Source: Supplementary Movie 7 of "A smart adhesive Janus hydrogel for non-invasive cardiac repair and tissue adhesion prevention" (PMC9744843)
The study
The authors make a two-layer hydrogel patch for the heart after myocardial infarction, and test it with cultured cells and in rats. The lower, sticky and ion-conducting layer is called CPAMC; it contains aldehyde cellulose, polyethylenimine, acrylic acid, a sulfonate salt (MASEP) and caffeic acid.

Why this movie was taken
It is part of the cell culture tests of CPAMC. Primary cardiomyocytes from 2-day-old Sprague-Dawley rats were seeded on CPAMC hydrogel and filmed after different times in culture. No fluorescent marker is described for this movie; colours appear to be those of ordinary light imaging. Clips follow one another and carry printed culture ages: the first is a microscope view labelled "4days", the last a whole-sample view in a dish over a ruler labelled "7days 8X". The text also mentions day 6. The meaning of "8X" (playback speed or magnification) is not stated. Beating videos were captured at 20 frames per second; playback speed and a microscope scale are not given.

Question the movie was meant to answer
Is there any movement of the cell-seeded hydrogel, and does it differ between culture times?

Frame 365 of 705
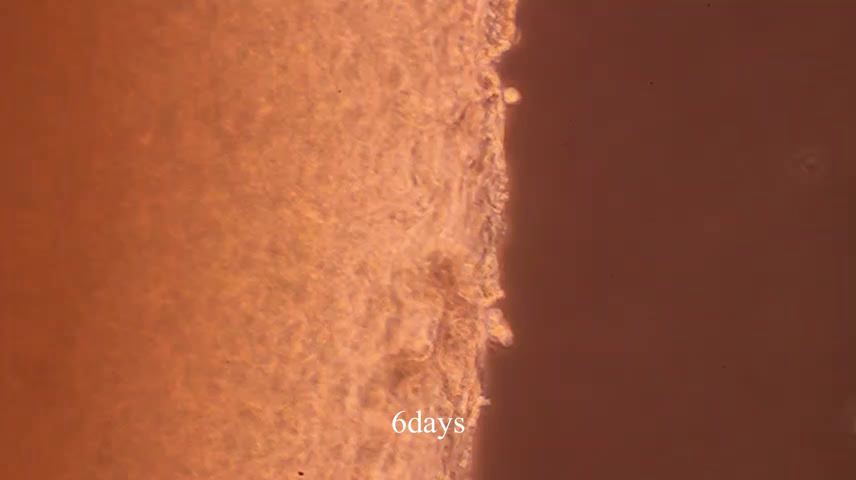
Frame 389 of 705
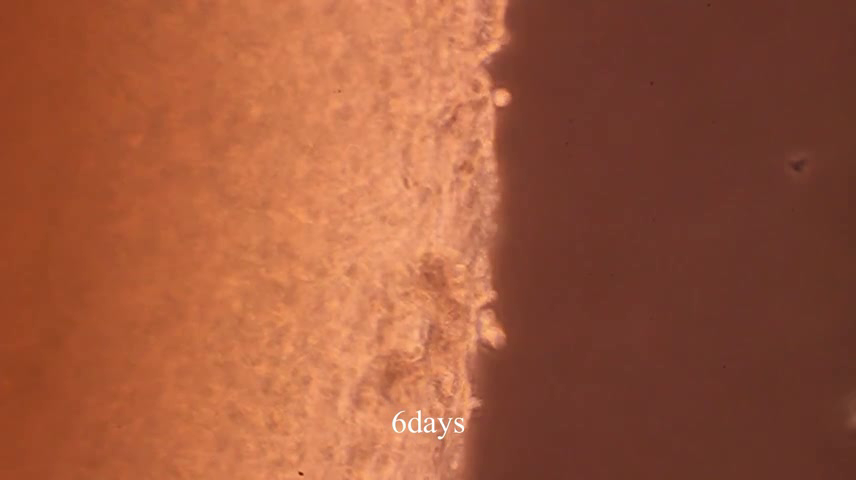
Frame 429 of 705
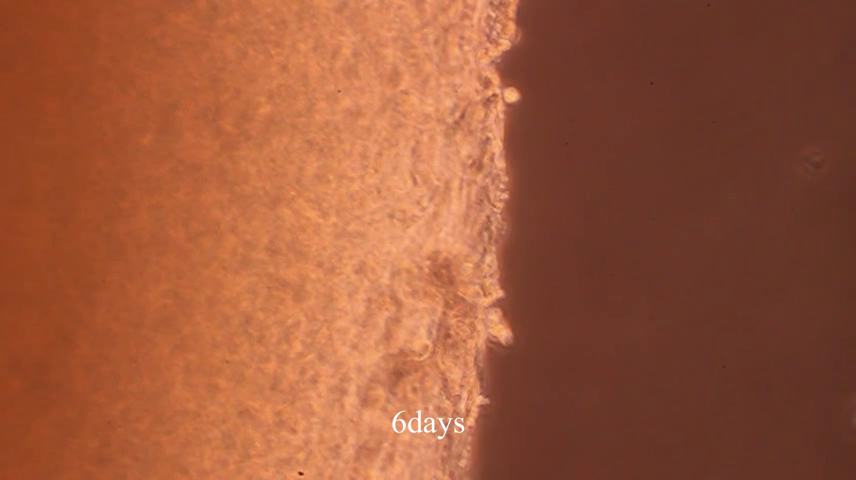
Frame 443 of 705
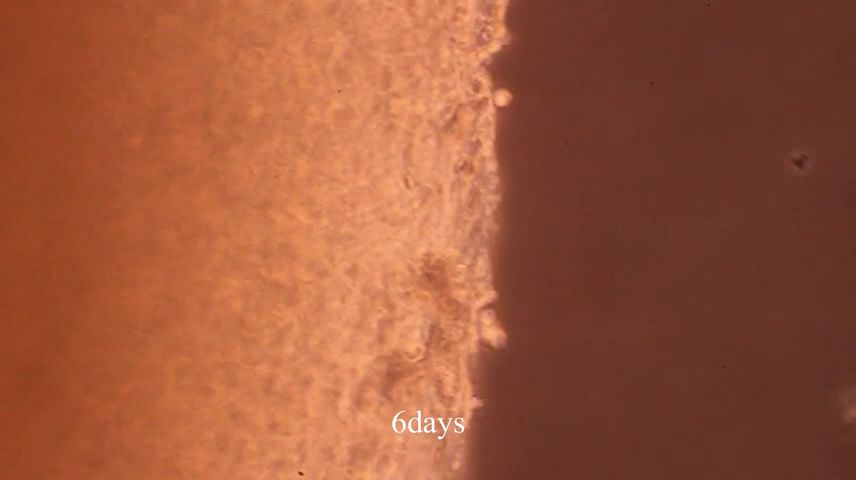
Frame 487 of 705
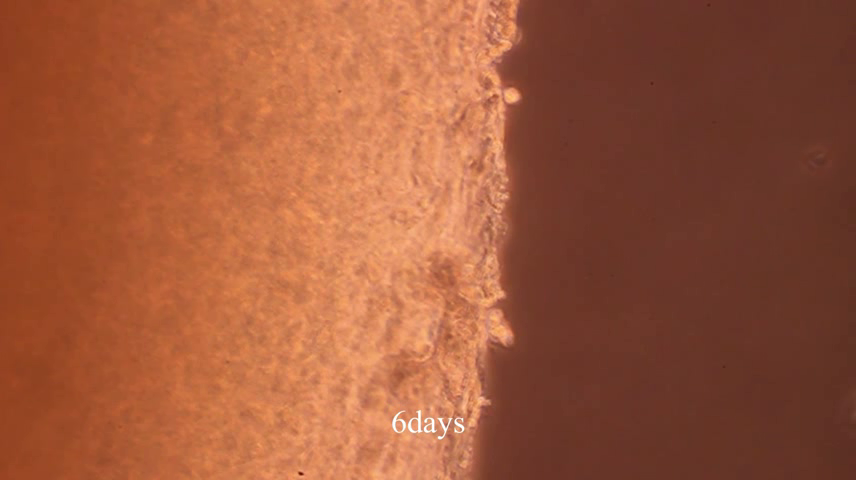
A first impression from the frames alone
Pulls of nearly equal size at unequal intervals, with one early beat followed by an ordinary pause. Seen: five inward pulls, each four to five round-body widths, with peaks about 55, 59, 41 and 59 frames apart. The early fourth pull is not visibly smaller, and the pause after it is not lengthened. Known: in coupled heart cells, an early beat with a normal following pause suggests that the pacemaker was reset, while early beats are often weaker when calcium release has not recovered. Inference: much the same coupled population responds all-or-none, and calcium release has recovered within about 40 frames. A fixed-rate external drive fits this poorly. Dropped movie frames could also shorten one interval.

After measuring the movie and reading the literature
One early beat, full size, in heart-cell gel
In one day 6 clip a gel carrying rat heart cells pulled inward five times by almost the same distance; one pull came about a quarter early and was neither weaker nor followed by a longer pause, which is probably ordinary irregular beating and, seen once in an edited movie, cannot show how the rhythm is set.

What could not be tested comes first. No full original recording, cell-free gel, contraction blocker or electrical map of this gel is available, so neither the cause of the early pull nor the state of calcium release can be read from this movie.

What is seen is clear. A gel covered with newborn-rat heart cells should twitch when the cells fire together. In the day 6 clip the whole visible edge swings inward about 70 pixels, holds briefly and returns, five times. Onsets are 54, 59, 42 and 60 frames apart. Sizes are 71.5, 71.0, 70.2, 69.7 and 70.0 pixels, and widths 8.9-9.4 frames. So one of five pulls is early, not visibly smaller, and followed by an ordinary interval, as the first reader wrote.

Is the short interval real? There is reason to doubt. During recovery from pull 3 the picture brightens by 2-3% and the motion is uneven; a camera exposure change or an edit would do this. Against a cut at that point, the slow creep back to rest from frame 503 to 529 matches the other cycles step for step, and the rest that follows is itself short. A seamless cut just before frame 531 remains possible. I tried drifting debris as an independent clock. Its shift in this cycle, 3.6 px across and 2.7 px up, lies between the values expected with and without missing frames, so it does not settle the matter. I put a real short interval at about 70%.

What would it mean? Little can be concluded. In a culture without a dominant sinus rhythm, an early beat with no compensating pause is expected whether a pacemaker was reset or simply fired early. Equal pull size is weak evidence for equal calcium release: every pull ends at nearly the same position, as a gel that can bend only so far might. At 20-30 frames per second, 42 frames is 1.4-2.1 s, when calcium stores would be expected to have refilled. A fixed-rate drive does fit poorly.

Other clips disagree: day 4 is uneven, day 5 regular, day 7 calcium uneven but poorly measured. Supplementary Fig. 10a shows this very field, while 10b plots near-regular 1.2 s beats of a different shape. Uneven spontaneous rhythm is known in rat engineered tissue (PMC4160570) and mouse monolayers (PMC9541716); resetting by early stimuli is known too (PMC12900431).

Verdict: a correct observation, once in one clip, of what is probably an ordinary event; the interpretation is neither confirmed nor refuted.

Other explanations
1. Missing frames or an edit shorten the interval, about 30%. For: brightness step and uneven motion at 497-505; the movie is assembled from clips; debris x shift is compatible. Against: a cut at about 498 cannot shorten the later rest, and from 503 to 529 the creep follows the normal course; debris y shift fits a real interval. A seamless cut near 521-531 is not excluded.
The rest, about 70%, is a real short interval, divided by cause (none tested):
2. Interval scatter of the usual pacemaker, about 50%. For: day 4 intervals are also uneven. Against: the other three intervals differ by only about 6 frames; day 5 is regular.
3. Ectopic beat with pacemaker reset, the reader's reading, about 15%. For: non-compensatory pause. Against: one event, no origin or spread measured.
4. Beat provoked by a disturbance linked to the brightness step, under 5%. For: the step comes about 30 frames before. Against: the resting margin does not shift.
5. Fixed-rate external drive or stage movement, about 1-2%. Against: uneven intervals, twitch shape, refocusing with each pull. No cell-free control was filmed.

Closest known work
Nearest: PMC4160570 (opened in passages): undrugged rat engineered heart tissue beats in bursts of 8-10 s separated by 30-40 s of inactivity. Same: spontaneous uneven rhythm of rat heart tissue recorded as movement. Differs: bursts, epinephrine present, no single early beat analysed.
PMC9541716 (opened in passages): murine heart-cell monolayers show beat-interval variability; larger excursions vanish with blebbistatin. Same: interval scatter. Differs: electrical recording, no pull size.
PMC12900431 (opened in passages): phase resetting in human stem-cell heart spheroids; in the cell model, late stimuli trigger an all-or-none early action potential. Same: the reset idea. Differs: imposed stimuli.
PMC3197640 (opened in passages): human tissue beats regularly, said to differ from rat tissue. Same: filmed contraction, interval scatter. Differs: species.
Left as new: only one full-size early pull with an ordinary next interval on this particular gel, if no frames are missing.

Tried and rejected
- Looped footage: no distant frame near identical.
- Splice at the brightness step as sole cause of the short interval: rejected, since the rest after 503 is itself short and its creep is normal.
- Crossfade ghosting at 497-503: none seen.
- Lasting frame-rate change after the step: rejected, since pull width and the next interval are normal.
- Debris clock: first rough tracking seemed to favour a real short interval; the matched-phase repeat does not decide, so that support is withdrawn.
- Force-interval relation from Movie 6: traces too step-like.
- Skipped even frames and the original file: not available.

